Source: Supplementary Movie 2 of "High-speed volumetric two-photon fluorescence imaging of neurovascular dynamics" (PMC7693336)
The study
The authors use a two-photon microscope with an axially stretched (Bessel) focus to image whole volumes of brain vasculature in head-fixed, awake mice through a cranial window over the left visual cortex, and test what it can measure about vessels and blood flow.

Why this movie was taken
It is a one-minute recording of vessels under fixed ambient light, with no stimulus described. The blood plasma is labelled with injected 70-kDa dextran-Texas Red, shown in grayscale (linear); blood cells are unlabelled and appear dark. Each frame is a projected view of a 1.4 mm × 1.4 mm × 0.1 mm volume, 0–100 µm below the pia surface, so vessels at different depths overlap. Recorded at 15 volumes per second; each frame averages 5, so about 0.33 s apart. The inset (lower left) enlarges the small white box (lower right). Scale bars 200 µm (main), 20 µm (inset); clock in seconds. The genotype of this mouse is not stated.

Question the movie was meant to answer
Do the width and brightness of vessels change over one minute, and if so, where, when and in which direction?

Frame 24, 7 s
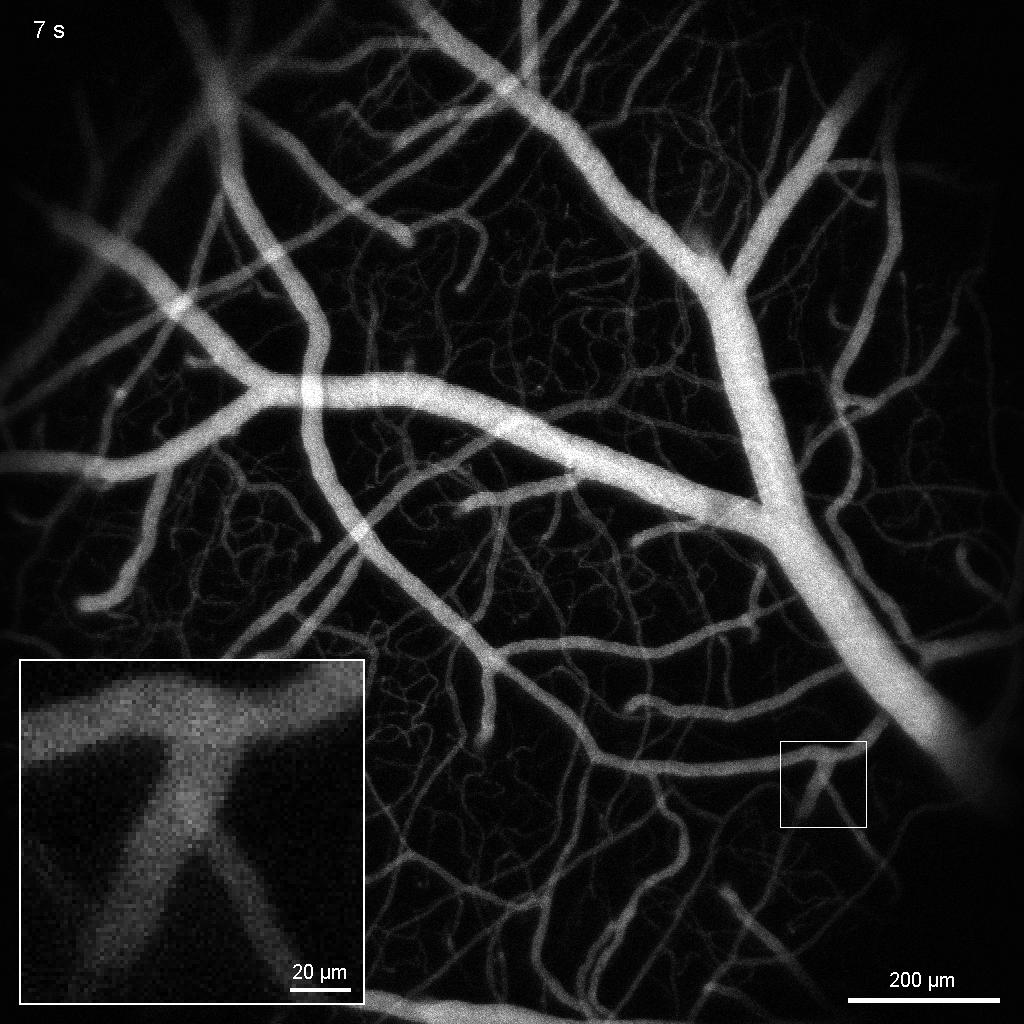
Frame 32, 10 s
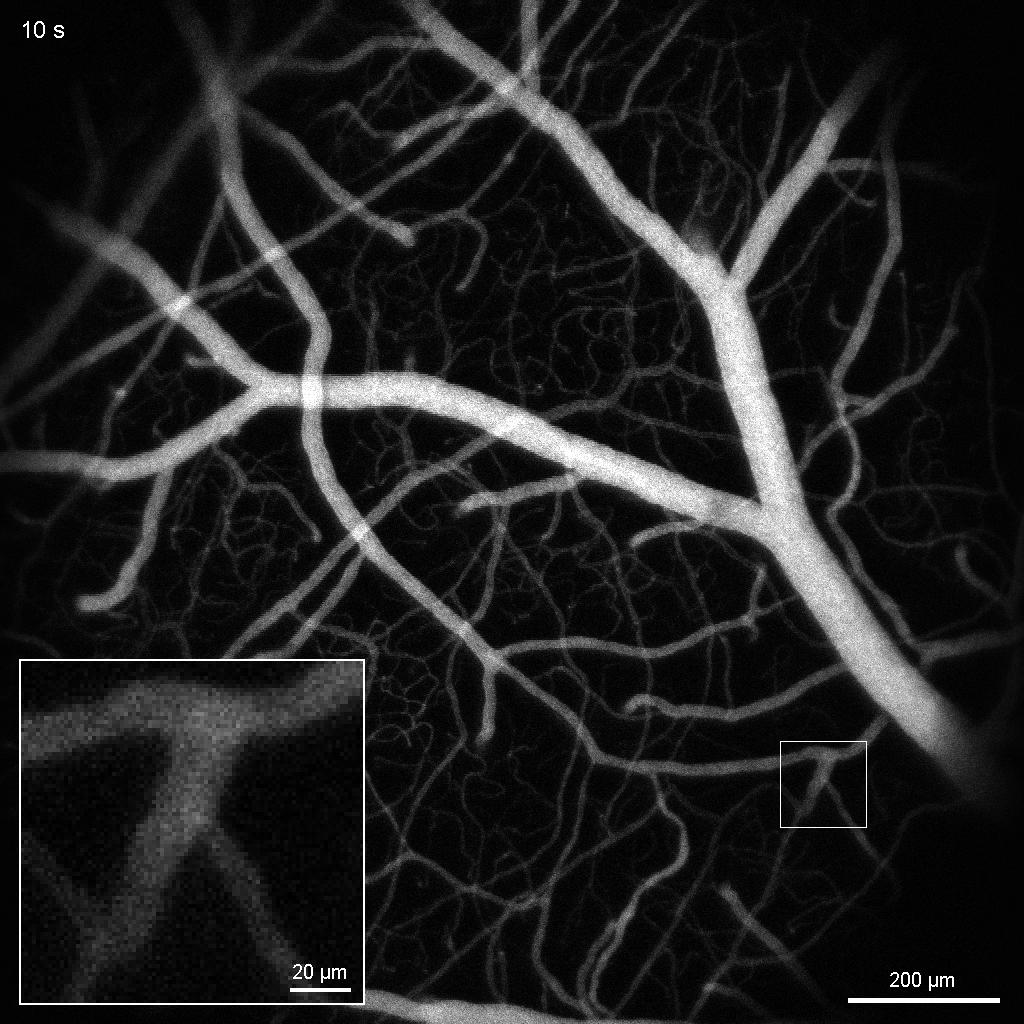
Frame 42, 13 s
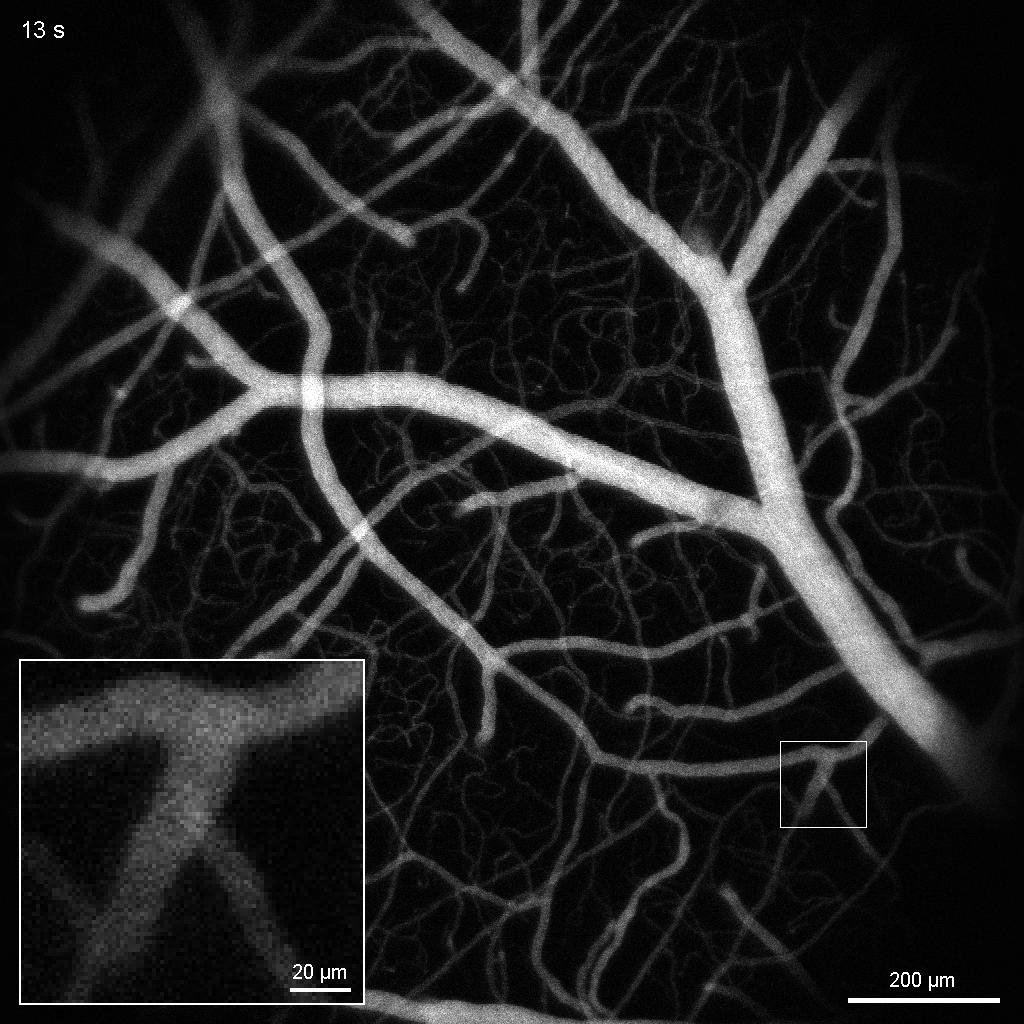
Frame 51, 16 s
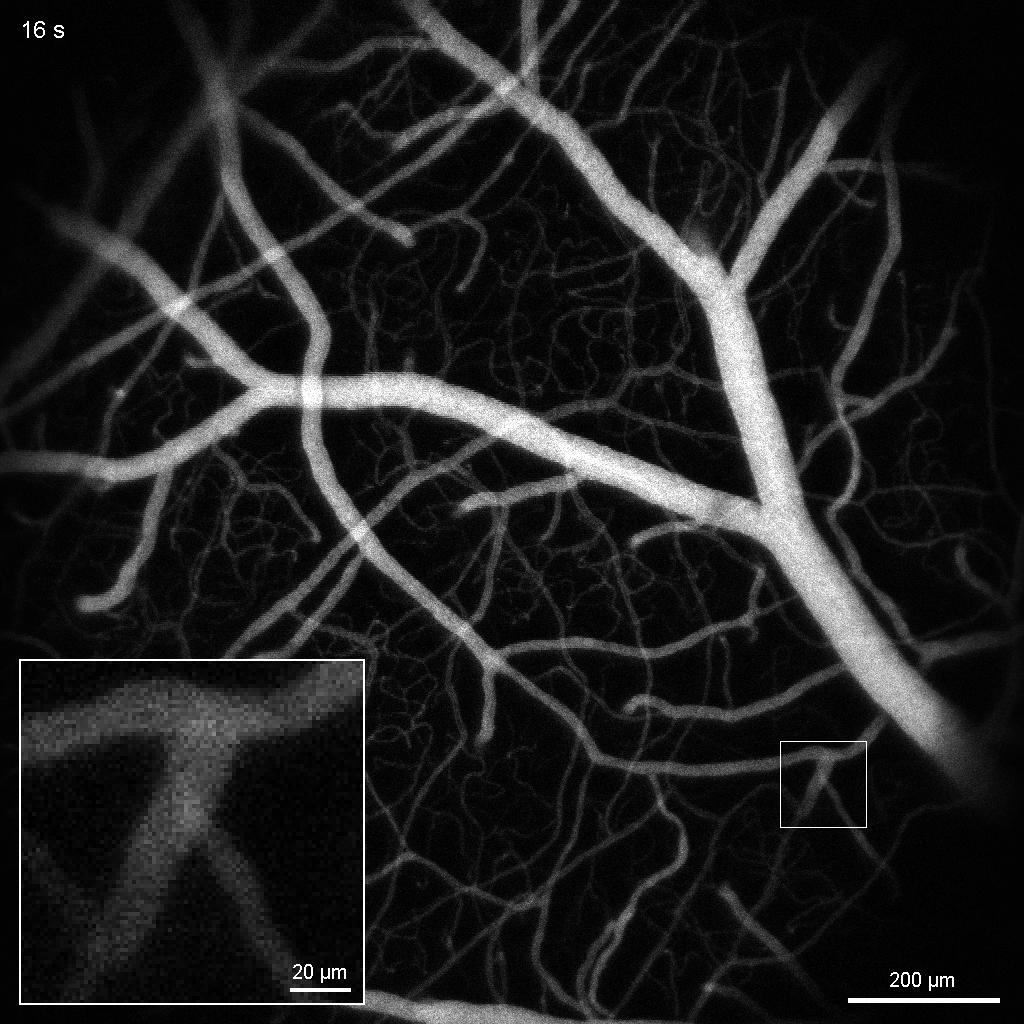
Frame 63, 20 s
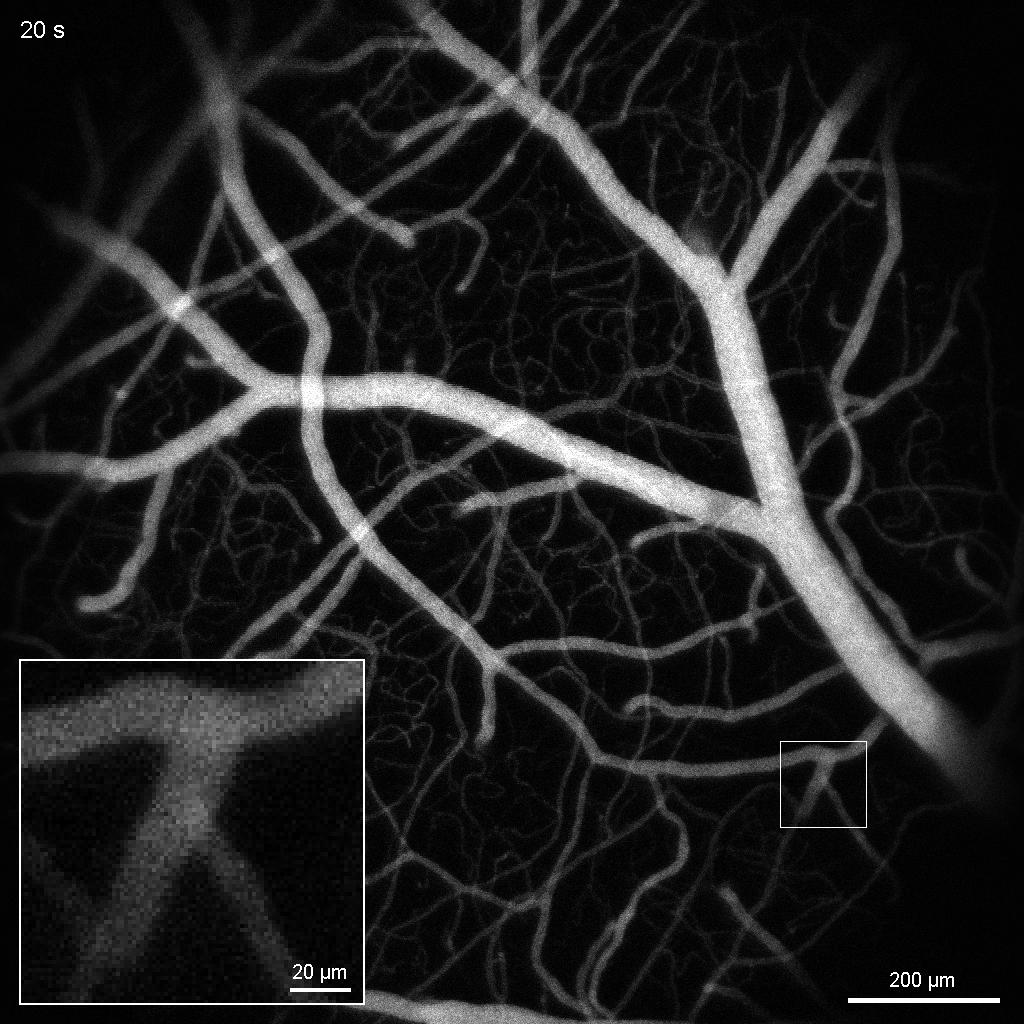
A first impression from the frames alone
Field-wide arteriolar oscillation near 0.17 Hz, faster than the usual 0.1 Hz and irregular. Seen: eight low points about 5-7 s apart (near 11, 18, 24, 29, 35, 41-42, 46-47 and 51-52 s), shared by arterioles on both sides of the large vein, which itself stays within about 1 µm. Known: vasomotion in awake mice is usually strongest near 0.1 Hz. Inference: a common neural, arousal or movement input, or fast conduction along vessel walls, paces smooth muscle. One minute is too short to separate a noisy oscillator from repeated small behaviours.

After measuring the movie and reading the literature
Brain arterioles pulse together every six seconds
In one minute of one awake mouse, all ten sampled arterioles across a 1.4 mm patch of brain surface widened and narrowed together about every six seconds while seven vein sites changed by less than 1 µm; the source paper already plots these swings, and one minute is too short to prove a steady rhythm.

What cannot be shown comes first. One minute does not establish a steady 0.17 Hz rhythm: when a random slow signal may place its peak anywhere between 0.08 and 0.31 Hz, 9 of 10 arterioles look no sharper than chance. The decisive test, behaviour video with Movie 2, does not exist. In the only other long recording, Movie 3, 0 of 5 surface arterioles show the excess near 0.16 Hz, and 0 of 10 separate minutes match Movie 2.

What is seen is clear. In Movie 2, 10 of 10 sampled arterioles change width by 3.6-6.5 µm, far above the frame noise of about 0.3 µm, while 7 of 7 vein sites stay within 1 µm. All eight low points listed by the first reader are recovered, plus one near 5 s, at intervals of 5.9 ± 0.9 s. The boxed junction follows the same course. There is no drift and no repeated frame. Arterioles on both sides of the vein correlate with a median of 0.92; eight of ten are within 0.17 s of the rest, and two small branches lead slightly. Two veins carry a faint trace of the same rhythm, of unknown cause.

The interpretation is partly supported. The strongest peak is indeed nearer 0.17 than 0.1 Hz, with a second hump at 0.12 Hz. But this is not unusual: arterioles cycled at 0.152 Hz under pentobarbital (PMC10942987), and awake vasomotion is analysed over 0.05-0.25 Hz, in bouts, in PMC12361817. The shared pacemaker is inference. Movie 3 argues only mildly against a pupil-linked one, since pupil coherence with the surface artery is lost above 0.13 Hz.

The source paper already contains the finding. Fig. 3d plots these swings, Fig. 3g their spread over the arterioles, Supplementary Fig. 3 the arteriole against the steady venule, and the text calls them ~0.1 Hz vasomotion. The number is the only addition.

A by-product: 4 of 4 measurable sites on dural-type arterioles in Movie 3 carry excess power near 0.16 Hz that the surface artery and, at two sites tested, the pupil do not share. It is one mouse and perhaps one or two connected vessels, with the band chosen afterwards.

Best explanation: an ordinary, coordinated vasomotion bout (about 70%), with repeated small behaviours the main rival (about 25%). The observation is real, well measured and already published; I score it low.

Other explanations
1. Repeated small behaviours or arousal events, about 25%. For: surface arterioles in Movie 3 give discrete dilations related to the pupil (r 0.32-0.55 at five sites); Movie 2's two largest swings (39, 49 s) look alike. Against: in Movie 3 pupil coherence with the ROI 1 artery is 0.04-0.11 at 0.13-0.18 Hz, below the 0.28 limit, and trough intervals are 12-14 s. Another recording, pupil only: the test the finding asks for (behaviour video with Movie 2) cannot be run. 2. Blood-pressure wave, about 5%: near-zero lag fits; no pressure recorded. 3. Motion, focus, bleaching, sampling artefact, under 1% for the width changes. 4. Red-noise irregular fluctuation with no preferred rate: real swings, chance peak; compatible with explanation 1 or vasomotion and not excluded (9 of 10 sites). 5. After-effect of brief isoflurane before imaging (Methods): not testable.

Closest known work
Nearest: PMC7693336 (source, opened): same movie, traces and field-wide correlation; it says ~0.1 Hz, I measure a strongest peak of 0.17 Hz. Left as new: that number only. PMC10942987 (opened in passages): two-photon arterioles 0.152 ± 0.0126 Hz by cycle count with a spectral peak near 0.1 Hz, none in venules; differs in pentobarbital and smaller amplitude (2.78%). PMC12361817 (opened in passages): awake mouse speckle imaging, vasomotion taken as 0.05-0.25 Hz, bouts of about 83 s, strongest in arterial walls, least in veins. PMC11023696 (opened in passages): synchronised vasomotion in awake mice under visual drive at 0.15-0.50 Hz; stimulus-locked. PMC12096159 (opened in passages): pial arterioles oscillate, venules do not; searches 0.04-0.13 Hz only. PMC4188025 (abstract only): conscious mouse ear arterioles up to 0.25 Hz. Dural vessels: PMC11931294 (opened in passages) and PMC4181491 (abstract only) report constriction in locomotion; no 0.16 Hz rhythm seen there. PMC4764666 could not be opened.

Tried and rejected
Drift, duplicated frames, saturation: excluded. Movie 3 drift first returned zeros because of fixed overlays; repeated on a crop, at most 0.4 px. Site A7 of Movie 3 gave an impossible width and was dropped. A check's Movie 3 tracks for A5 (p 0.254) and A1 (p 0.004) were not centred on the vessel (widths 13.4 and 1.7 µm) and contradict; replaced by centred tracks there. Site D5 failed (70% of frames at profile edge). Earlier '109 windows' overlapped heavily; now 10 non-overlapping ones: surface 0.01-0.21, dural mean 0.10-0.37, so even dural sites never reach Movie 2's 0.47 there. Lags are near or below one frame, so no conduction speed is claimed. Pupil area by threshold is partly hidden by eyelid and whiskers.

